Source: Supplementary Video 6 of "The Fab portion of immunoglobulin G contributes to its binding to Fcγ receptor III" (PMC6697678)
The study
The authors use high-speed atomic force microscopy to film single antibody molecules (human, humanized or mouse/human-chimeric IgG1), or Fc fragments cut from them with papain, meeting the soluble extracellular part of the human receptor FcγRIIIa, and use hydrogen/deuterium exchange mass spectrometry to look for contact sites.

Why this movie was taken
It is one of three movies (4-6) made with Fc fragments; movies 1-3 use whole IgG1. Which antibody this Fc comes from (PMF37, trastuzumab or rituximab) is not stated; rituximab is likely from the listing order. No cells are present: purified receptor is held by its C-terminal histidine tag on nickel-treated mica, in buffer at room temperature. There is no fluorescence; the orange scale is the microscope's surface signal, with brighter normally meaning taller. The authors score binding by bright spots appearing or disappearing. Single panel; printed clock 0 to 111.6 s; scale bar 50 nm.

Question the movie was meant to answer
Do Fc fragments bind the immobilised receptor, and if so how long does each one stay?

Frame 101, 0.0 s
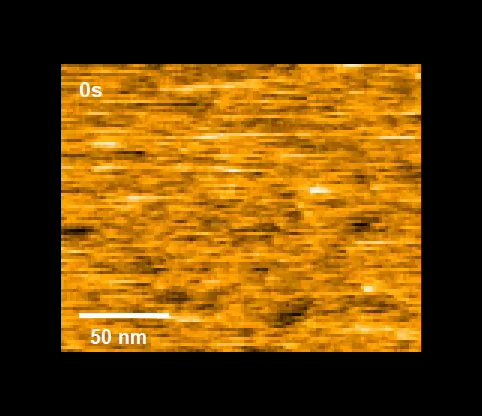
FcγRIIIa is the IgG receptor that natural killer cells use to recognise antibody-coated targets and trigger their killing; its affinity for IgG1 is modest (KD very roughly 10–400 nM, PMC9524020). Here only its soluble extracellular part is present, two immunoglobulin-like domains about 5 nm long, held by the C-terminal histidine tag so that the end normally nearest the membrane faces the mica. Its partner, which the movie's opening title names as the PMF37 Fc fragment, is a roughly 50 kDa dimer of the two heavy-chain tails. In crystal structures, one receptor wedges asymmetrically between the two CH2 domains near the lower hinge, with the Fc glycans tuning affinity. Papain has removed the Fab arms, so the experiment asks whether Fc alone suffices for binding and how long each fragment stays; an arrival should add a compact, persistent bump a few nanometres across.

At time zero no receptor carries an identifiable Fc. The surface is a low, uneven carpet, probably receptor on mica, without resolvable single molecules. Most tall signals are streaks only a scan line or two thick, which could be loosely held protein moving faster than the scan, or simply noise. Two more compact spots, right of centre and toward the lower right, are candidates at most; only persistence would support binding. Whether Fc is already in the buffer cannot be told.

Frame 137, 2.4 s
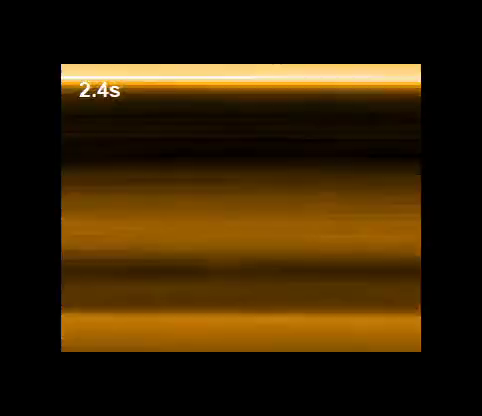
No Fc fragment can yet be shown docking on FcγRIIIa. The two candidate spots from time zero do not persist as distinct bumps through the next two seconds, so they were either noise or contacts too brief to confirm. A faint raised patch right of centre shows up intermittently up to 1.8 s, but it barely exceeds the surface flicker; it could be a receptor, an Fc on a receptor, or neither.

At 2.4 s the receptor layer cannot be read: height shifts in bands across the full 200 nm width, far wider than a roughly 50 kDa fragment, so the tip-to-surface distance was disturbed rather than a molecule binding or leaving. A milder banding occurred at 0.2 s and the carpet reappeared afterwards, so the layer had not been stripped then. Adding Fc solution to the chamber could cause such a jolt, but that is a guess. Binding can be scored only once the surface returns.

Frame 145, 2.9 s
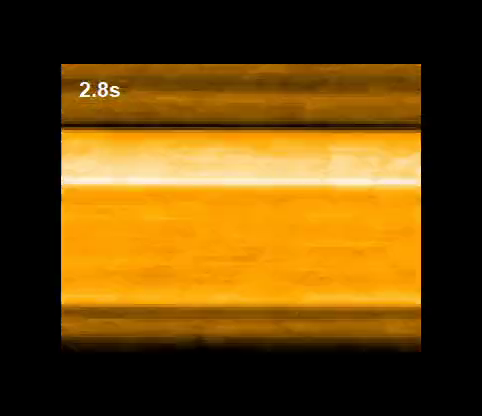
No Fc fragment can be credited with docking on FcγRIIIa in this interval, because the disturbance that began at 2.4 s is still shifting the height of whole scan lines. Fine, carpet-like texture is back within the bands at 2.6 s and more faintly at 2.8 s. The tip is therefore probably touching the protein layer again at least part of the time, which argues against wholesale loss of the receptor without proving that each molecule stayed put.

One compact bump, roughly 20 nm across, stands out near the centre of the field at 2.6 s. That is broader than an Fc-receptor complex, though tip broadening could account for it. It is not recognisable at 2.8 s, so it could be a brief Fc contact, a receptor or other protein passing under the tip, or part of the disturbance. Its loss cannot be scored as Fc release, since the height reference changed and the imaged area may have moved.

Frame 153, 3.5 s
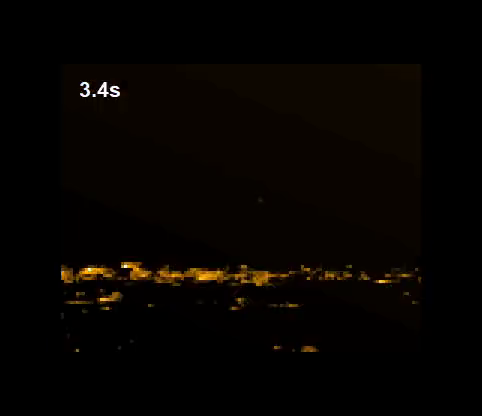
Fc binding to FcγRIIIa cannot be observed here, because the microscope has now all but lost the receptor layer. At 3.2 s the layer still shows faint texture beneath smooth height bands spanning the field, but by 3.4 s nearly the whole area reads at the bottom of the height scale. So sudden and uniform a drop does not look like Fc release or receptor detachment, which should remove bumps one at a time. The tip has more likely lost contact, or the height reference has shifted out of range.

The brief signals that remain lie mainly along one narrow band of scan lines across the field. They are probably moments when the reading re-entered the displayed range, not a row of bound Fc fragments.

Fc fragments could still be docking or leaving unseen. Any complex already present when the surface returns would have an unknown arrival time, so its measured stay would be only a minimum.

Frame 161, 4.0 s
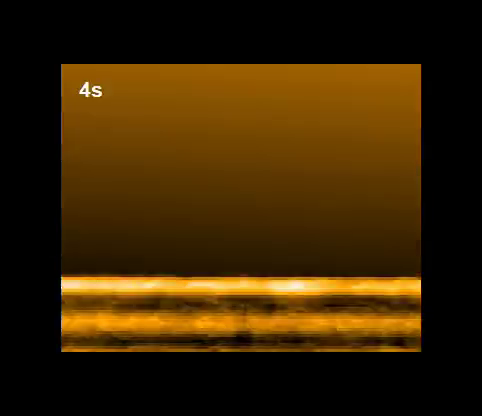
FcγRIIIa and any Fc fragments remain unreadable for most of this interval, but by 4.0 s the tip is probably finding the protein-coated mica again. Most of the field then carries a smooth height ramp with none of the receptor carpet's texture, as expected from a tip hanging in buffer while its height is adjusted. The ramp ends abruptly in bands with uneven texture across the bottom quarter. If scanning runs downward, the tip regained contact there, supporting the earlier reading of lost contact over receptor loss.

The brighter patches within these bands cannot be counted as Fc: they are stretched along scan lines on an unstable baseline, as is the full-width strip at 3.6 s.

Solution studies of IgG1 and FcγRIIIa generally find complexes lasting on the order of seconds or longer, so this gap could hide the start or end of a stay. It gives no evidence for or against binding.

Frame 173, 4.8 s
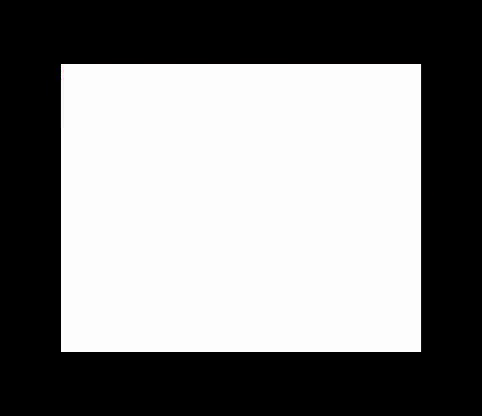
The protein layer is probably still on the mica, though no Fc fragment can be seen docking on FcγRIIIa or leaving it. At 4.2 s the tip meets the surface only in narrow bands, but by 4.4 s uneven, carpet-like texture covers roughly the lower two-fifths of the field. That supports the earlier reading of lost contact over a stripped layer, without showing whether each receptor kept its place or can still bind.

By 4.8 s the whole field reads at the top of the height scale, with no texture. Even if Fc filled every receptor, it should add bumps of a few nanometres and leave an uneven surface. Association of Fc with this receptor also normally depends on concentration and occurs molecule by molecule, so such a uniform jump within 0.4 s more likely means the height reference moved out of range. Occupancy is unknown here: white means neither saturation with Fc nor an empty receptor layer.

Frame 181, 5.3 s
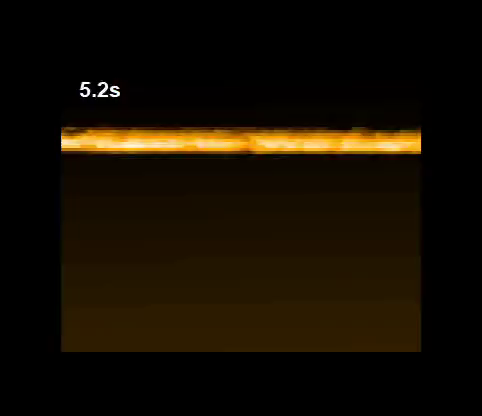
FcγRIIIa's occupancy by Fc is still unknown at 5.2 s on the printed clock, but the surface's abrupt switch from uniformly high to mostly low confirms that the white field at 4.8 s was not receptor saturation. Fc fragments leave independently and at random times, so a filled layer should empty bump by bump rather than all at once within about 0.4 s.

The protein layer is probably touched only in one strip roughly 15 nm deep, where uneven texture crosses the full width. Below it the height ramps smoothly, as it did at 4.0 s when the tip probably hung in buffer. The brighter patches inside the strip could be receptor, Fc on receptor or unstable contact; too few scan lines cross them to tell.

The layer has now been unreadable for nearly 3 s, long enough for a short-lived complex to form and dissociate entirely unseen.

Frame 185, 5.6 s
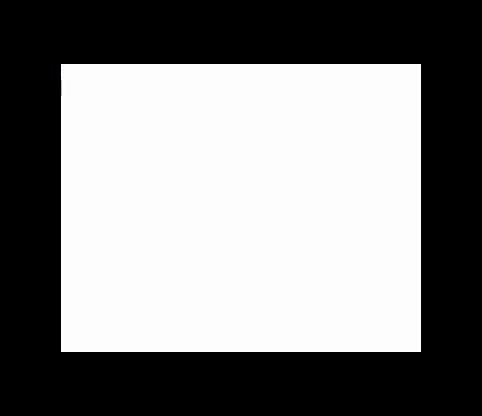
FcγRIIIa and any bound Fc fragments are unreadable again: at 5.6 s the whole field sits at the top of the height scale with no texture, as at 4.8 s. Taken as binding, the sequence high, mostly low, high would need every receptor to fill, empty and refill within about 0.8 s. Independent molecules would not do that in step, so the swing probably still reflects the tip's height control or reference going out of range.

The patches in the narrow strip at 5.2 s cannot be followed, so none can be scored as an Fc staying or leaving. The receptors probably remain held on the mica by their histidine tags, but this frame cannot test that. With more than 3 s now unreadable, the surface that returns will need its own baseline, because a bump present then could be an Fc that docked unseen or simply a different patch of receptor.

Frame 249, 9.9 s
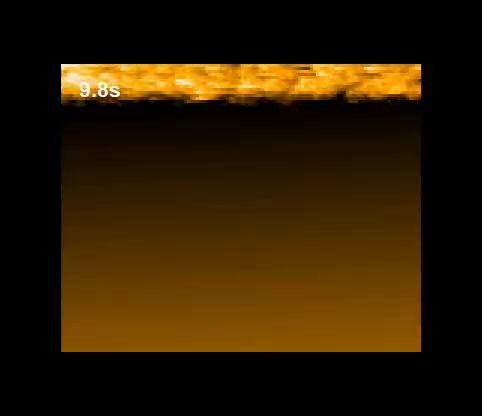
FcγRIIIa and any Fc on it stayed unreadable for almost this whole interval: the field sat unchanged at the top of the height scale from 5.6 to about 9.6 s. Four seconds without any texture or fluctuation is what a height signal held out of range looks like, not a filled receptor layer, whose molecules would still give an uneven surface.

The receptor layer is most likely still on the mica, because at 9.8 s uneven, carpet-like texture fills a strip roughly 20 nm deep along one edge of the field. The rest is the smooth ramp seen at 4.0 s and 5.2 s, probably the tip hanging in buffer. The strip's inner border is ragged, with contact lasting a few scan lines longer at some places than others. A tip parting from, or nearing, a layer of uneven height would do this, because the tallest molecules touch it over the longest range. Feedback noise could also contribute.

The brighter patches in the strip could be receptor, Fc on receptor or clustered protein. Too few lines cross them, on too unstable a baseline, to tell. More than 7 s have passed since the last stable surface, so Fc fragments could have bound and left unseen, and neither their arrivals nor their stays can be recovered from this gap.

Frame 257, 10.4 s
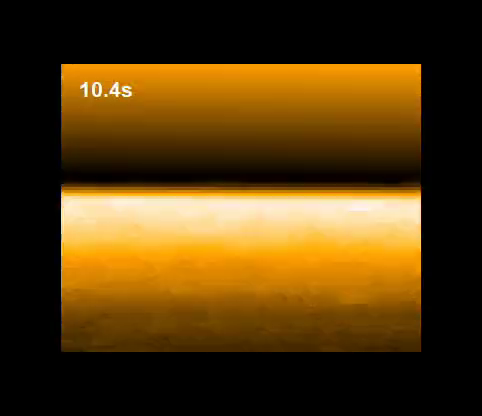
The protein layer holding FcγRIIIa is probably still widespread on the mica, but no Fc fragment can be seen docking or leaving. At 10.0 s uneven texture fills about 70% of the field, its broadest return since the disturbance began, which strengthens the case against wholesale receptor loss. A few hollows roughly 10–20 nm wide interrupt it. They may be gaps between clusters of receptor, but they are not recognisable at 10.4 s and could equally be brief tip errors. An empty patch would not in any case show that Fc had left.

By 10.4 s contact has lapsed and returned within the field: a smooth ramp gives way to a full-width jump, then fades gradually into faint texture. That fading suggests the height control settling after re-contact if scanning runs downward. Fc arriving on receptors would not form such a straight, field-wide front. Intact texture also cannot tell whether the receptors remain folded and able to bind.

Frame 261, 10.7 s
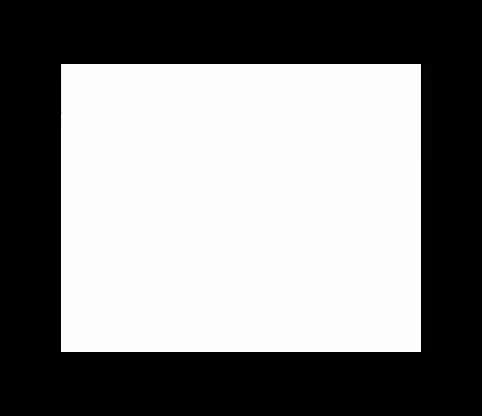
FcγRIIIa's occupancy by Fc cannot be read again: the faint protein texture visible at 10.4 s has given way, within about 0.3 s, to a field uniformly at the top of the height scale, as at 4.8 s and 5.6 s. This is again probably a height reference out of range, not Fc filling the receptors. The fading at 10.4 s, which I took as possible settling after re-contact, did not lead to a stable view of the layer.

Repeated loss and recovery of contact may also matter to the molecules. A tip landing hard could probably push an Fc off its receptor or displace a receptor held only by its histidine tag, though nothing here shows that happening. The gap since the last stable surface is now over 8 s, so any complex seen later may not reflect undisturbed binding before it.

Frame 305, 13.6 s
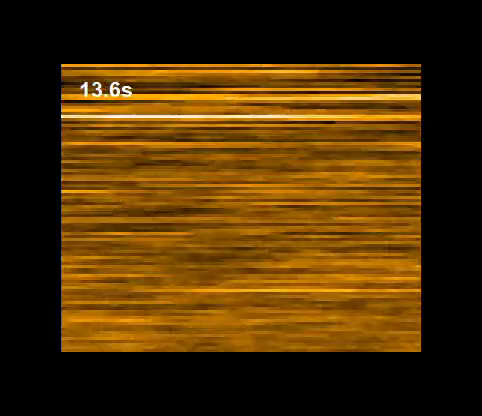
The protein layer presumed to carry FcγRIIIa has survived the disturbance, and one site near the centre briefly gives the best candidate so far for an Fc on a receptor. Uneven carpet fills the field again by 11.4 s and stays readable to 13.2 s, which largely rules out wholesale stripping. Within it, a tall signal stands out within about 6 nm of the same place from 12.0 to 12.4 s, strongest at 12.4 s. It is lost in the carpet at 12.8 s, returns at 13.0 s and is absent at 13.2 s.

The candidate is only a few scan lines thick and drawn out along the scan, as a tethered protein that wobbles or is dragged by the tip would be. Its flickering fits a mobile receptor without Fc at least as well as an Fc on a receptor. If it is Fc, it stayed for only about 1 s, and had gone while the layer could still be read; it could equally have left and been replaced in between.

At 13.6 s whole scan lines jump in height and the layer becomes unreadable again, so anything docking after that would be missed.

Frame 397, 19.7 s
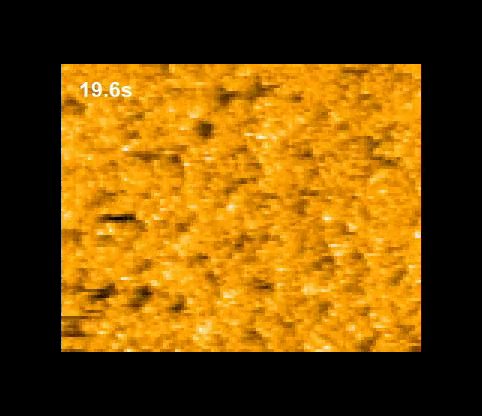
The protein layer presumed to hold FcγRIIIa is readable again and looks densely packed, but it shows no convincing docked Fc. Whole-line jumps still hide it at 14.6 s. Texture returns from 15.6 s, and by 18.6–19.6 s fine grains a few nanometres across cover the field, interrupted by compact hollows roughly 10 nm wide. The field also grows brighter overall, but a shared height reference is a likelier cause than receptors filling together.

Three hollows in the upper part of the layer recur within about 6 nm between 18.6 and 19.6 s, so they are probably real gaps between proteins. Others nearby fade over that second, perhaps because loosely tethered protein swings into them or the tip tracks them poorly.

No tall, compact particle holds its place from one view to the next, near the centre or elsewhere, so this stretch serves as a quiet baseline for the layer. Crowding could matter: Fc mainly contacts the receptor's membrane-proximal domain, here facing the mica, so close neighbours might hinder docking.

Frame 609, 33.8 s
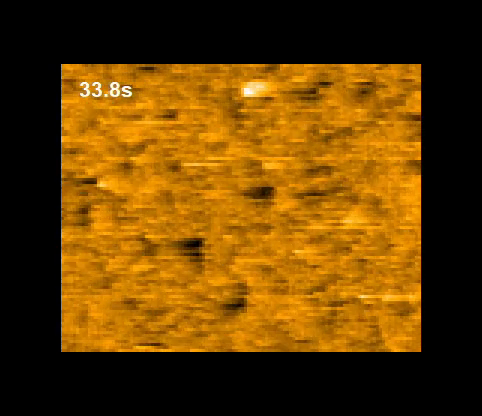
Fc fragments are now probably docking on FcγRIIIa singly, and the first ones leave quickly. A compact tall particle appears left of centre by 25.6 s, holds its place within a few nanometres, and is gone by 27.6 s: a stay of about 2 s. A second appears near the top of the field at 29.2 s and is gone by 30.4 s, about 1 s later. A third docks at 33.0 s within roughly 10 nm of where the second stood, allowing for drift, and is still there at 33.8 s.

Each is roughly 15 nm long and spans several scan lines, unlike the one-line streaks, and each appears and disappears in a step from one scan to the next. That fits single Fc-receptor complexes broadened by the tip, though loosely held receptor, clustered protein or Fc stuck non-specifically would look similar. The layer around them stays readable and drifts only a few nanometres, so drift does not explain their loss. Dissociation is plausible, but the tip may have knocked them off.

The return near the same spot may mean that a few sites in the layer are especially accessible, or simply chance. Crowding does not block docking entirely, but three sightings cannot show how much of the receptor can bind.

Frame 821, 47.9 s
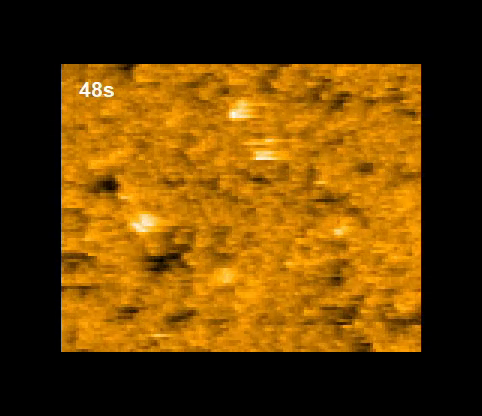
At least one probable Fc now stays far longer than a passing contact, and several more reach the layer almost together. The compact particle near the top persists in every view from 33.0 to 48 s. A shorter bump appears in the lower centre at 34.4 s and also stays, while an unsteady particle at lower left lasts only about 1 s, from 34.6 to 35.4 s.

Between 43.6 and 44.0 s four new particles appear at once: upper left, left, just below the top one, and lower centre beside the shorter bump. The older top particle keeps its height, so a sudden sharpening of the tip is an unlikely cause. Before this, new particles came about once every three seconds, so four independent dockings within 0.4 s would be improbable; a local burst of Fc, from uneven mixing or a small cluster breaking up, is a guess. Their stays then differ: the lower-centre one leaves within about 1 s, the upper-left one after about 3 s, and two remain at 48 s.

The particles also move. The left one switches between positions about 13 nm apart within a single scan. The top one shifts about 15 nm, of which stage drift explains only about half. Tether swinging, rebinding to a neighbouring receptor or pushing by the tip could each do this.

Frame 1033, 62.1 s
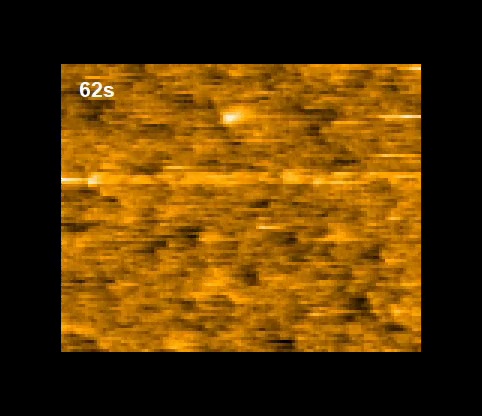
Two probable Fc fragments leave the receptor layer one at a time while two bumps stay, as independent dissociation predicts even though the leavers arrived together at 44 s. The left particle goes between 52.4 and 52.8 s, after about 8.5 s, and the one below the top between 54.8 and 55.2 s, after about 11 s. Each is lost in a single step with no gradual shrinking. The top particle remains through 62 s, 29 s in all if it is one molecule, and the shorter lower-centre bump has now lasted nearly 28 s. Their persistence argues against general tip failure, although the tip could have dislodged the others.

The left particle moves again before leaving, settling about 8 nm away at 50 s, while its two bright neighbours barely move. It may have swung on its tether, rebound to an adjacent receptor or been pushed by the tip.

New arrivals continue. One sits just below the particle under the top one for about 1 s, from 49.0 to 50.0 s, and another stays at the right edge for nearly 3 s, from 56.8 to 59.4 s. Others, at upper left at 50.8 s and near the top at 52.8 s, are caught in one view only. The unequal stays could reflect chance alone, differing Fc glycans or non-specific sticking.

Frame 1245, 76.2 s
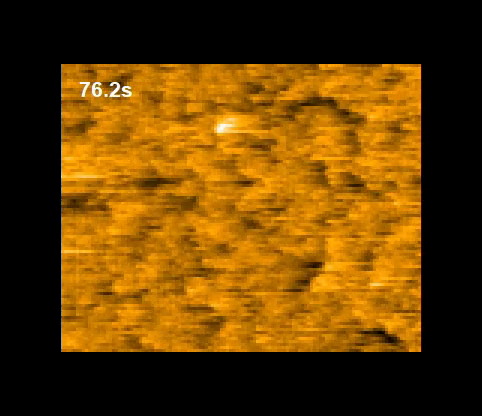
Several kinds of stay are visible on the receptor layer: one probable Fc persists while others remain for seconds or only a moment. The particle near the top is present in every view through 76.2 s, about 43 s if it is one molecule. The shorter lower-centre bump fades after 64.4 s, some 30 s after it appeared.

A taller particle then occupies a spot about 8 nm from that bump from 70.6 to 75.6 s and is gone at 76 s, a visit of about 5 s. Its height varies from scan to scan, so it may be swinging, or two molecules may have followed one another. Another stays about 4.5 s at the lower edge, from 64.8 to 69.2 s, and a compact one at lower right lasts only about 0.5 s, from 68.8 to 69.2 s. Single-view bumps at 62.4, 64.2, 64.4 and 67.6 s stand at separate places and are gone by the next view.

Short visits fit moderate-affinity binding with random dissociation, although the tip may have swept some away. The repeated occupation near the lower centre could mean that a few receptors there are well exposed. The long stay increasingly raises alternatives to simple dissociation: rapid rebinding, a non-specifically stuck Fc or a receptor clump.

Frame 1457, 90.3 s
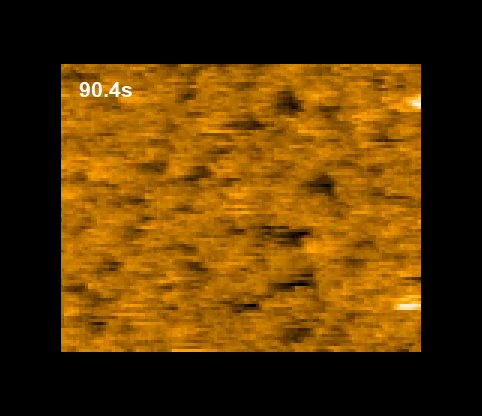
The longest-staying probable Fc has now left the receptor layer. The particle near the top is briefly distorted at 81.2 s, thin at 81.6 s and gone by 81.8 s, so it stayed about 48.5 s if it was one molecule. Its disappearance weakens the alternative of a permanently stuck Fc or clump, though weak non-specific sticking or repeated rebinding before final escape remain possible.

Spontaneous dissociation fits, but the tip could have dislodged it: in a DNA-origami test, fast scanning removed streptavidin even from single biotins, a far stronger bond (PMC7496922). The layer's texture stays readable throughout, so tracking was not lost.

Very short visits are frequent around this time. Compact particles appear at separate places at 76.8, 77.6, 77.8, 79.2, 82.0, 82.6, 83.2 and 84.4 s, each seen in only one or two views and so lasting about half a second or less, while one at the left edge stays about 1.6 s, from 83.6 to 85.2 s. Many contacts therefore fail to become long stays, as weak encounters or tip removal would predict.

A particle at the upper right edge becomes visible from 81 s and holds its place through 90.4 s. It grows clearer as the layer drifts slowly inward, so it may have docked earlier, outside the view. Another compact signal appears at lower right at 90.4 s.

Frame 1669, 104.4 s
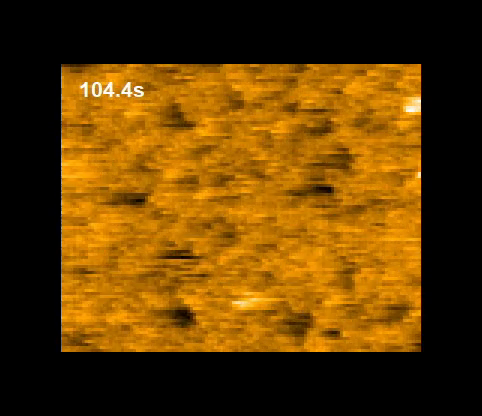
Fc fragments are probably still docking on FcγRIIIa one at a time, and a new long stay has begun. A compact particle appears in the lower centre at 92.2 s, where none stood at 92.0 s, and remains within about 5 nm through 104.4 s, about 12 s so far. The edge particle also holds its place, now for at least 23 s. The new particle is thinner and fainter at 104.4 s, but it has fluctuated from scan to scan throughout, so this is not yet release.

Others leave quickly. The 90.4 s arrival at lower right is gone by 90.6 s. One at lower left lasts about 1 s, from 95.2 to 96.2 s, one at the bottom left corner about 1 s, from 103.2 to 104.2 s, and a low bump to the right of the new particle about 2.4 s, from 98.0 to 100.4 s. Compact particles at 95.4, 97.0 and 97.2 s are caught in one view each, and one near the centre returns at 98.6–98.8 s. Another bump shows intermittently at the right edge below the first from 101.6 s.

Random dissociation can give unequal stays, but many short visits beside a few long ones could also mean a mix of weak contacts and properly docked Fc, or non-specific sticking. Occupancy stays low, perhaps because Fc is dilute or few receptors are accessible.

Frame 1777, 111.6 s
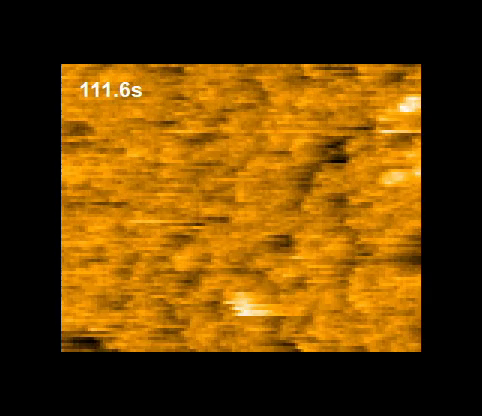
Two probable Fc fragments remain on the FcγRIIIa layer as the movie ends, with a third weaker one at the edge, while others make much briefer contacts. The lower-centre particle regains its compact shape by 104.8 s and is tall at 111.6 s, so its thinning at 104.4 s was not release. Its minimum stay is now about 19 s, and that of the upper edge particle about 30 s; the latter may have docked earlier, before drift brought it into view. At 111.6 s the lower-centre particle is broader and streaked, perhaps swinging, dragged by the tip or joined by a neighbour.

A smaller bump further down the right edge, flickering earlier, is present in nearly every view from 105.6 s, a minimum of about 6 s. Beside it a new particle appears at 111.2 s and is still there at 111.6 s, possibly a fresh docking. Contacts near the top at 105.8 s and near the centre at 106.8 s are seen in one view each, so they last under about half a second, and one at the top of the field stays less than 1 s, from 110.6 to 111.4 s.

Overall, the movie supports reversible Fc capture without Fab arms, with stays from a fraction of a second to tens of seconds. Height alone cannot exclude non-specific sticking, and the final stays are cut short by the recording.

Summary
FcγRIIIa's extracellular domains, tethered to mica by their histidine tags, form a crowded layer that probably captures PMF37 Fc fragments (named in the opening title) from solution and releases them at irregular intervals. From 0 to 2.2 s no Fc could be identified. From 2.4 to about 15 s the layer was mostly unreadable: uniformly high fields at 4.8 s, 5.6–9.6 s and 10.7 s reflect lost height tracking, not receptor saturation, and the returning texture argues against wholesale receptor loss. Companion movies with other Fc or whole IgG show a similar jolt in their first seconds, so a shared step, possibly adding the antibody, is a likely cause.

From about 16 to 25 s the readable layer carried no particle that held its place. Compact particles, each a probable Fc on receptor, then came and went in single-scan steps. The first stayed about 2 s, from 25.6 s. One near the top stayed from 33.0 to 81.6 s, and a shorter bump in the lower centre from 34.4 to about 64.4 s. Four arrived together at 44.0 s and left after about 1, 3, 8.5 and 11 s. Many others lasted under 5 s, often under half a second. A particle at the right edge, visible from 81 s, and one in the lower centre, from 92.2 s, remained at 111.6 s. Occupancy stayed low, about six at most.

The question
The movie answers partly. Fc fragments probably bind the immobilised receptor reversibly: compact particles appear, hold their places and disappear separately, while the surrounding layer remains readable. The four that appear at 44.0 s and leave at different times, and the longest-staying one vanishing between 81.6 and 81.8 s, show this best. Stays ranged from under half a second to about 48.5 s. The two bright particles still present at 111.6 s give minimum stays of about 30 and 19 s. These assume each particle is one molecule throughout. Height alone cannot prove Fc identity or exclude non-specific sticking, tip-driven removal or rapid replacement, and these few events cannot give a reliable off-rate.

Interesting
Brief visits coexist with stays of tens of seconds. This could mean weak encounters alongside properly docked Fc, differing Fc glycans, tip removal, which can break even streptavidin–biotin (PMC7496922), or simply random dissociation. I am sure of the spread but not its cause. Many more stays, with defined glycoforms, a non-binding Fc mutant, receptor-free mica and varied tip force, would separate these.

Four particles reached a region about 100 nm across within 0.4 s, against roughly one every few seconds otherwise. Independent docking would rarely do this, and the older particle kept its height, so sharper imaging is unlikely. A local burst of Fc is a guess. Repeats at known, well-mixed Fc concentrations would show whether arrivals really cluster.

Some particles moved relative to the layer: the left one switched between positions about 13 nm apart, and the long-staying one crept about 7 nm beyond drift. They might have swung on their tethers or rebound nearby, which could prolong stays in dense receptor layers. My confidence is low, since the tip could have pushed them. Faster imaging at varied tip force, with soluble receptor added as competitor, would distinguish these.

